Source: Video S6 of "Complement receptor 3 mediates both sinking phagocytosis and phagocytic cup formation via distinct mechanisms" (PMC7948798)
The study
The authors isolate resident peritoneal macrophages from wild-type or knockout mice, present them with human red blood cells coated with antibody and/or complement, and film single encounters in 3D to test what Fcγ receptors, complement receptors and their signalling partners do.

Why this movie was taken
It is a wild-type example, for comparison with macrophages lacking the tyrosine kinase Syk. The red blood cells carry mouse IgG2b against human CD235a, which Fcγ receptors recognise; no complement was added. Macrophages are green (Alexa Fluor 488 anti-F4/80 antibody, a surface label); red blood cell membranes are red (CellMask Orange). Single panel: a 3D reconstruction in perspective, made from 16 two-channel spinning disk confocal z-stacks, one every 15 s (about 4 min), at 37 °C. No clock is printed. The grid gives the scale; the small label appears to read 1 unit = 10.32 µm.

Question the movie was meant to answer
How do wild-type macrophages respond to IgG-coated red blood cells that touch them, what does the macrophage surface do, and over what time?

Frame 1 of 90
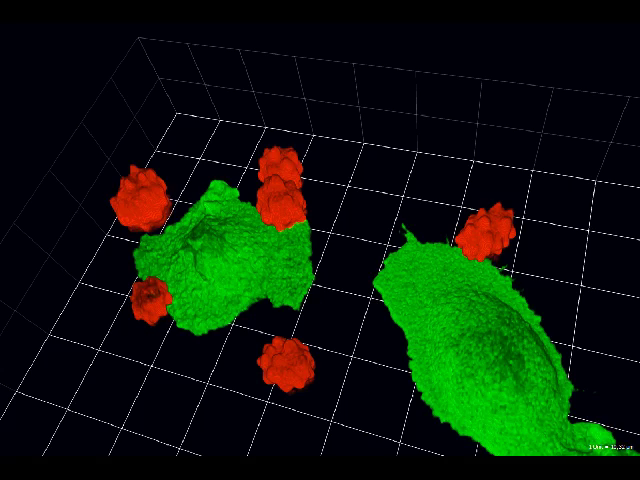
Resident peritoneal macrophages are meeting human red cells coated with IgG2b. The larger macrophage has already finished one: the study's Videos S4 and S5 show these same cells just beforehand, and in them it wraps a red cell at its far end, now mostly outside the view. The smaller macrophage touches several red cells without having engulfed any. The antibody's Fab arms hold CD235a on the red cell, leaving its Fc tails facing the macrophage's Fcγ receptors. From other work, receptors clustered by these tails are phosphorylated by Src-family kinases on their ITAM motifs and recruit Syk, whose signals drive actin assembly. Membrane then advances around the target, bond by bond, and closes to form a phagosome. This wild-type sequence is the reference for judging what is lost without Syk.

Both macrophages are adherent and well spread, with thin margins around a raised body, as F4/80 outlines. On the smaller one, a red cell of a touching pair rests on the margin, where it landed about 90 s earlier (Video S5), and another abuts a different edge; a red cell also sits at the larger macrophage's border. Two others appear unattached. CellMask shows knobbly, echinocyte-like red cells whose exposed surfaces are uncovered. A thin line of F4/80–CellMask overlap at the resting cell's base shows close apposition, but no cup is evident; extension of F4/80-labelled membrane over a red cell would show that the receptors have engaged.

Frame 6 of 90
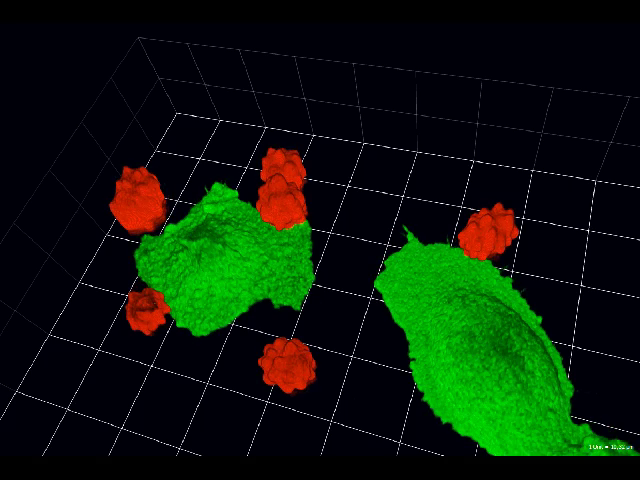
The smaller macrophage is still in the contact phase: no F4/80-labelled membrane has risen around any red cell over this single 15 s step. The contacts do differ in firmness. The red cell at the smaller macrophage's lower edge has turned and slid along the margin, and now meets it at little more than one knob, so it is probably held by few bonds or merely resting there. The red cell of the pair that lies on the margin has kept its place and the thin line of F4/80–CellMask overlap at its base, as expected of a tethered target, although a settled, unbound cell could look the same.

The macrophage surface is active away from these contacts. Fine spikes now project from the smaller cell's upper tip, and the folds on its back have rearranged, probably as ongoing actin-driven probing and ruffling. At the far end of the larger cell a rounded lobe has flattened. This lobe lies beside the red cell that macrophage has just swallowed (Video S4), so it is probably cup membrane settling back after uptake rather than fresh probing.

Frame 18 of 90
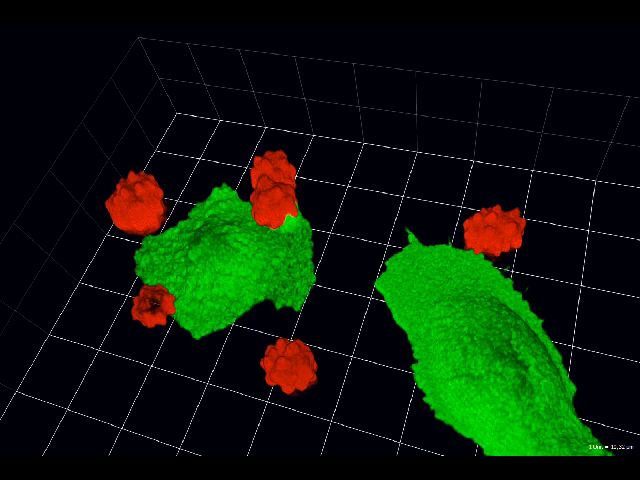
The smaller macrophage has begun to engulf a target: F4/80-labelled membrane now rises over the near side of the lower red cell of the pair, the first sign here that Fcγ receptors have engaged productively. The lip appears within the last step of about 15 s, after roughly one step without it. That red cell had already rested on this margin for about 135 s, counting from its arrival in Video S5, so a long quiet contact gives way to abrupt extension, probably once enough receptors are clustered. Syk-dependent actin assembly probably pushes this membrane up, though neither is labelled. The lip is one-sided, and most of the red cell is still exposed. The pair has also shifted slightly over the macrophage, its outer member moving with it although no membrane reaches that cell.

The response is local: the red cells beside the other margins have turned or shifted without gaining a lip, and the spikes at the smaller cell's tip have gone. The red cell at its lower edge remains against the margin, loosely placed but not lost.

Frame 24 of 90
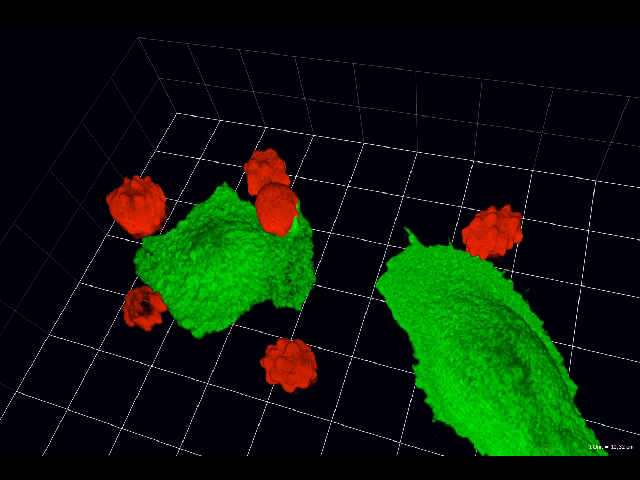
The engaged red cell is now being mechanically deformed, as expected if the macrophage has a firm grip on it. Within about one 15 s step, it has lost its knobs and become a smooth ovoid, while the unattached red cell nearby keeps its knobs. Receptor-bound membrane is probably spreading beneath it and along its hidden side, pulling its flexible membrane taut, although rotation to a smoother face could contribute. In another wild-type encounter of this study, a red cell likewise turns smooth just as a first thin rim appears beside it (Video S1), which favours grip over rotation. The F4/80-labelled lip persists at the near corner and now extends up the outer flank as a narrow strip, where only a hairline showed one step earlier. The cup is therefore remodelling and still lopsided, with most of the visible red cell surface uncovered.

The outer partner has turned and swung aside, still knobbly and touching the engaged cell, so the macrophage is handling one target rather than the pair as a unit. The red cell by the lower edge has slipped outward to a narrow contact, which again suggests weak attachment, and no other red cell has gained a lip.

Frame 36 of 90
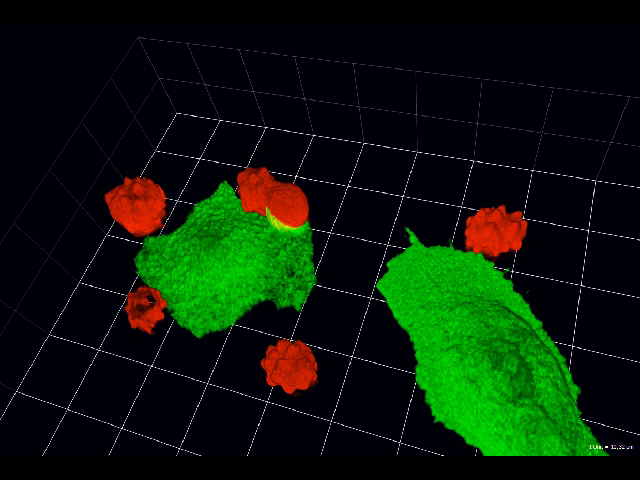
The smaller macrophage is now forming a recognisable phagocytic cup. F4/80-labelled membrane makes a continuous crescent around the base of the engaged red cell on the side facing the macrophage body, roughly 45 s after the first lip. Most of this crescent appears in the later of the two 15 s steps; before that, only a small patch lay by the outer flank. The earlier flank strip has gone, so it was a transient extension or was turned out of view, rather than the start of a steadily advancing rim. F4/80 and CellMask overlap along the crescent, as expected if thin macrophage membrane lies tightly against the red cell, probably zippered on by successive Fcγ receptor–IgG bonds.

The target has gone from tapered to rounded and smooth, probably as the cup redistributes tension around it, and its top remains exposed. Its knobbly partner has swung in against the macrophage margin, still without a cup. The other red cells have gained none either, so engulfment remains local.

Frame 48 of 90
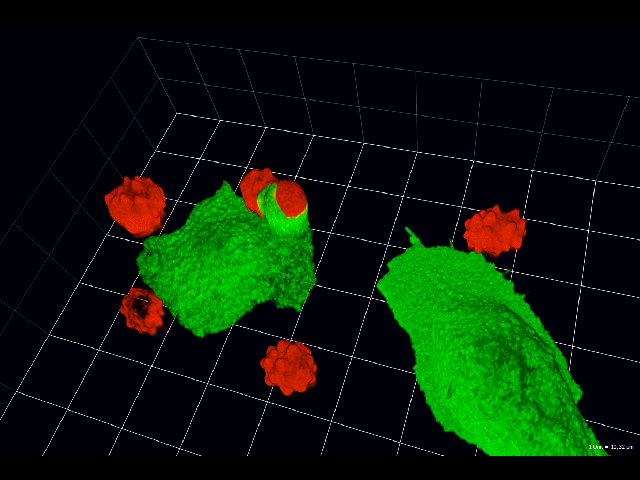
The smaller macrophage is now driving its cup up around the red cell. Over about 30 s, the shallow crescent becomes a high F4/80-labelled wall, leaving a rounded cap exposed. The rim climbs first along the flank facing the partner red cell, by roughly 3–4 µm as seen in projection while the rest barely moves, then broadens and rises 1–2 µm across the side facing the macrophage body. The cup therefore advances in local sectors rather than as an even ring. Both gains are kept, in contrast with the earlier transient strip, so the cup has probably passed from probing to sustained extension. Actin assembly at the rim probably pushes membrane onto fresh IgG for more Fcγ receptors to bind. The cell's spread outline barely changes, so membrane probably comes from surface folds or internal vesicles rather than from retraction.

In the later step, a second fold appears between the two red cells, with F4/80–CellMask overlap along the partner's edge. The macrophage may be starting to engage that partner, or the first cup's wall may simply be pressing against it. Other red cells remain without cups.

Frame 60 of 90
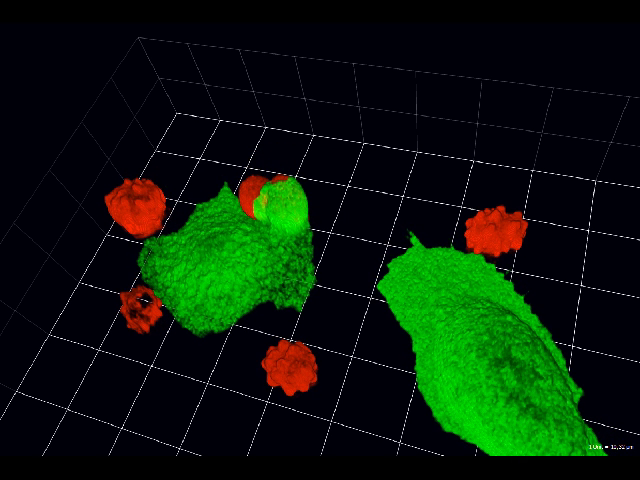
The smaller macrophage has nearly enclosed its first target and is now engaging the second. Roughly 105 s after the first lip, the F4/80-labelled wall has climbed over the crown of the red cell. The exposed cap shrinks to a small patch in the first 15 s step and to a sliver at the far top in the next. The cup is not visibly sealed, and its far side is hidden. In other work, closure needs PI3-kinase signalling, membrane delivery and rim contraction, none of which is labelled here.

The partner has lost its knobs, one step after the fold appeared beside it, repeating the first target's sequence. Overlapping F4/80 and CellMask then give way to a broader F4/80-rich sheet along its near side. This favours true Fcγ receptor engagement over passive pressing, and makes tension from attached membrane a likelier cause of smoothing than rotation. The macrophage is therefore building two adjacent cups, while red cells elsewhere stay knobbly and uncovered.

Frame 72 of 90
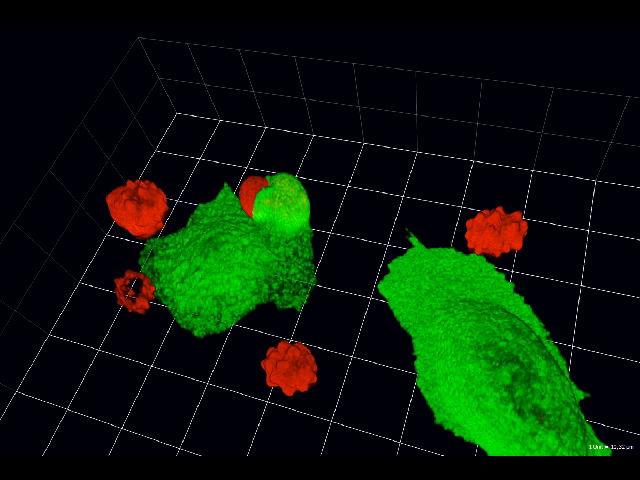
The smaller macrophage has now wrapped the visible crown of its first target, while the second cup has almost paused. The last CellMask sliver at the top disappears under F4/80-labelled membrane in the first 15 s step, about 120 s after the first lip. Speckled F4/80–CellMask overlap persists over the dome, as expected of thin membrane held close to the red cell. Sealing is still unproven: a trace of CellMask remains along the outer flank, the far side is hidden, and the target has not visibly sunk into the cell body.

On the partner, the F4/80-labelled sheet thickens and its overlap with CellMask fades, until it looks continuous with the first cup. Yet its rim gains little ground: the partner's exposed surface shrinks only about 6% over the two steps, as seen from this side. The two cups may be competing for membrane or actin machinery while the first nears closure, although advance on the hidden side could be missed.

The red cell at the opposite margin shifts along the edge without a cup, so contact there still has not triggered engulfment.

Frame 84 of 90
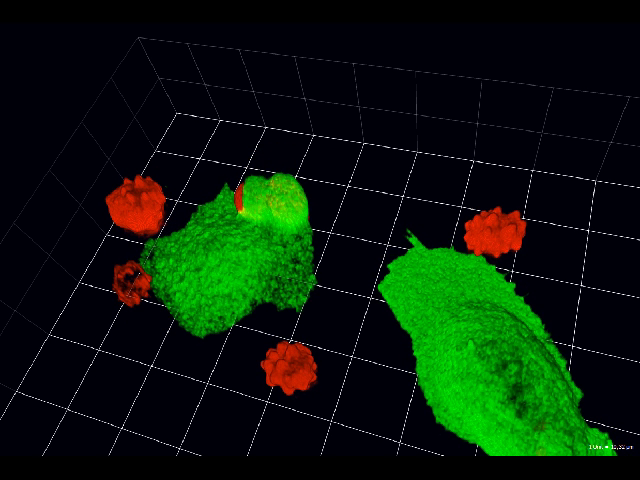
The smaller macrophage is now wrapping its second target almost as completely as the first. The second cup's rim advances only slightly in the first 15 s step, then sweeps across most of the partner in the next, leaving a CellMask sliver on the side facing the macrophage's pointed tip. This takes roughly 90 s from the first fold beside it, similar to the first target's pace from lip to near-coverage. The rim spreads sideways from the first cup, so already engaged membrane probably gave Fcγ receptors a broad front from which to zipper onward. F4/80–CellMask overlap marks where the rim still meets the red cell near the cell body.

The two targets now form adjoining F4/80-covered domes that still stand above the cell, so wrapping has outpaced any inward transport, and sealing remains unproven. The macrophage's spread outline barely changes, again suggesting membrane drawn from folds or internal stores. The red cells at its opposite margin turn but stay knobbly and uncovered, and the larger macrophage reshapes its far edge without engaging a target.

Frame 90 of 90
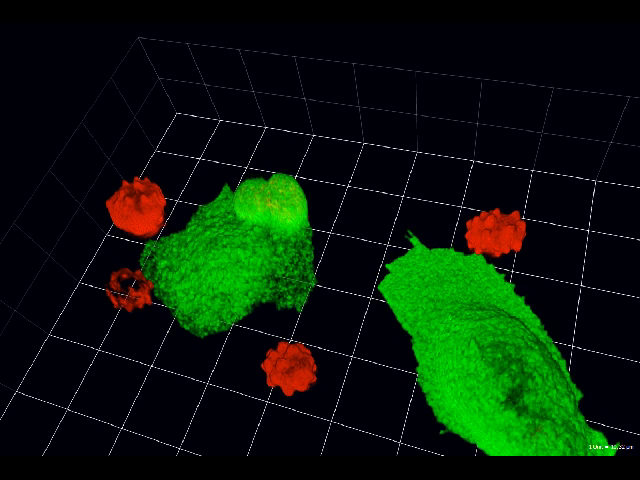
The smaller macrophage finishes covering the visible surface of its second target in this last step of about 15 s. F4/80-labelled membrane closes over the remaining CellMask sliver, about 105 s after the first fold appeared beside that red cell, close to the first target's roughly 120 s. The last exposed part was the side farthest from the first cup, which supports a rim zippering outward from already engaged membrane. Overlap with CellMask fades where the rim met the red cell near its base and persists mainly where the two domes meet, probably where thin membrane lies tight against both targets.

Both targets still bulge from the surface and a faint trace of CellMask remains on the first one's outer flank, so the movie shows near-complete wrapping but not sealing, internalisation or digestion. The red cell at the opposite margin shifts along the edge, still uncovered after about five minutes at this macrophage (Video S5 shows its arrival), and the larger macrophage, which swallowed one red cell just before this movie, takes no other in view. This wild-type cell therefore wraps each engaged target within about two minutes, but contact alone, even for minutes, does not always lead to engagement.

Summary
Resident peritoneal macrophages meet IgG2b-coated red cells, whose exposed Fc tails are ligands for Fcγ receptors. In other work, receptor clustering triggers Src-family kinase and Syk signalling, and actin then drives membrane around the target; none of these is labelled here. Videos S4 and S5 show the same cells just beforehand: the larger macrophage swallows one red cell, and the smaller one's first target lands about 90 s before this movie starts. For a further 30 s or so, the smaller macrophage touches red cells without visibly responding. By about 45 s, it raises a one-sided F4/80-labelled lip on one target, which then loses its knobs. The early extension is unstable, but a crescent forms by about 90 s and becomes a high wall by about 120 s, when a fold appears beside the neighbouring red cell. Membrane covers the first target's visible crown by about 165 s. The second cup spreads sideways from the first, nearly pauses while the first finishes, then sweeps over its target's visible surface by about 225 s. Both targets still bulge from a cell whose spread outline has barely changed. The other red cells in view remain uncovered, and the larger macrophage takes no second one.

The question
The movie answers it partly. A wild-type macrophage responds locally: its surface membrane rises as a close-fitting cup, initially lopsided, and covers the visible surface of each of two targets in about 105–120 s (first: frames 18, 48 and 66; second: frames 48, 72 and 90). The wait can be longer than the wrapping: the first target sat on the margin for about 135 s before the lip. Contact alone does not guarantee a cup, since one red cell at another margin stays uncovered after about five minutes. Sealing, internalisation and digestion are not shown here, and the far sides are hidden. In the study's Syk-knockout movie (Video S7), red cells touch macrophages for about 10 min without any cup, and a commentary on this study reports that IgG-coated red cells are not ingested without Syk or the FcR ITAM adaptors (PMC8191298). That fits a Syk-dependent cup, but typical timing needs more cells, and IgG dependence needs uncoated red cells.

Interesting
1. Both targets lose their knobs before wrapping is complete, while the unengaged red cells stay knobbly. A third wild-type target does the same as its first thin rim appears (Video S1), whereas red cells touching the spread Syk-deficient macrophage stay knobbly. Adhesion and cup tension may stretch the red cell membrane. I am moderately confident, with only three targets. Test by tracking shape with labelled actin, with and without actin or myosin inhibitors, and with stiffened red cells.

2. The second cup grows from the side shared with the first, but its target's exposed surface shrinks only about 6% between frames 60 and 72, as the first cup covers its crown, and about 70% between frames 78 and 84. An active cup may lower the threshold for engaging a neighbour yet compete with it for membrane or actin; proximity and a hidden far side could also explain this. Confidence is low. Test by placing IgG targets at controlled distances and times, with an uncoated neighbour as control.

3. F4/80 over the smaller macrophage's spread margin fades by about a third and turns patchy, while the larger cell's margin does not. This is probably not membrane drawn into the cups: the fading begins before any crescent forms, and the margin of a Syk-deficient macrophage that makes no cup fades by about a fifth over a similar time. Bleaching or surface rendering of a thin, weakly labelled margin explains it more simply. I am moderately confident. Test by quantifying raw stacks with a second membrane marker and photoactivating margin membrane.

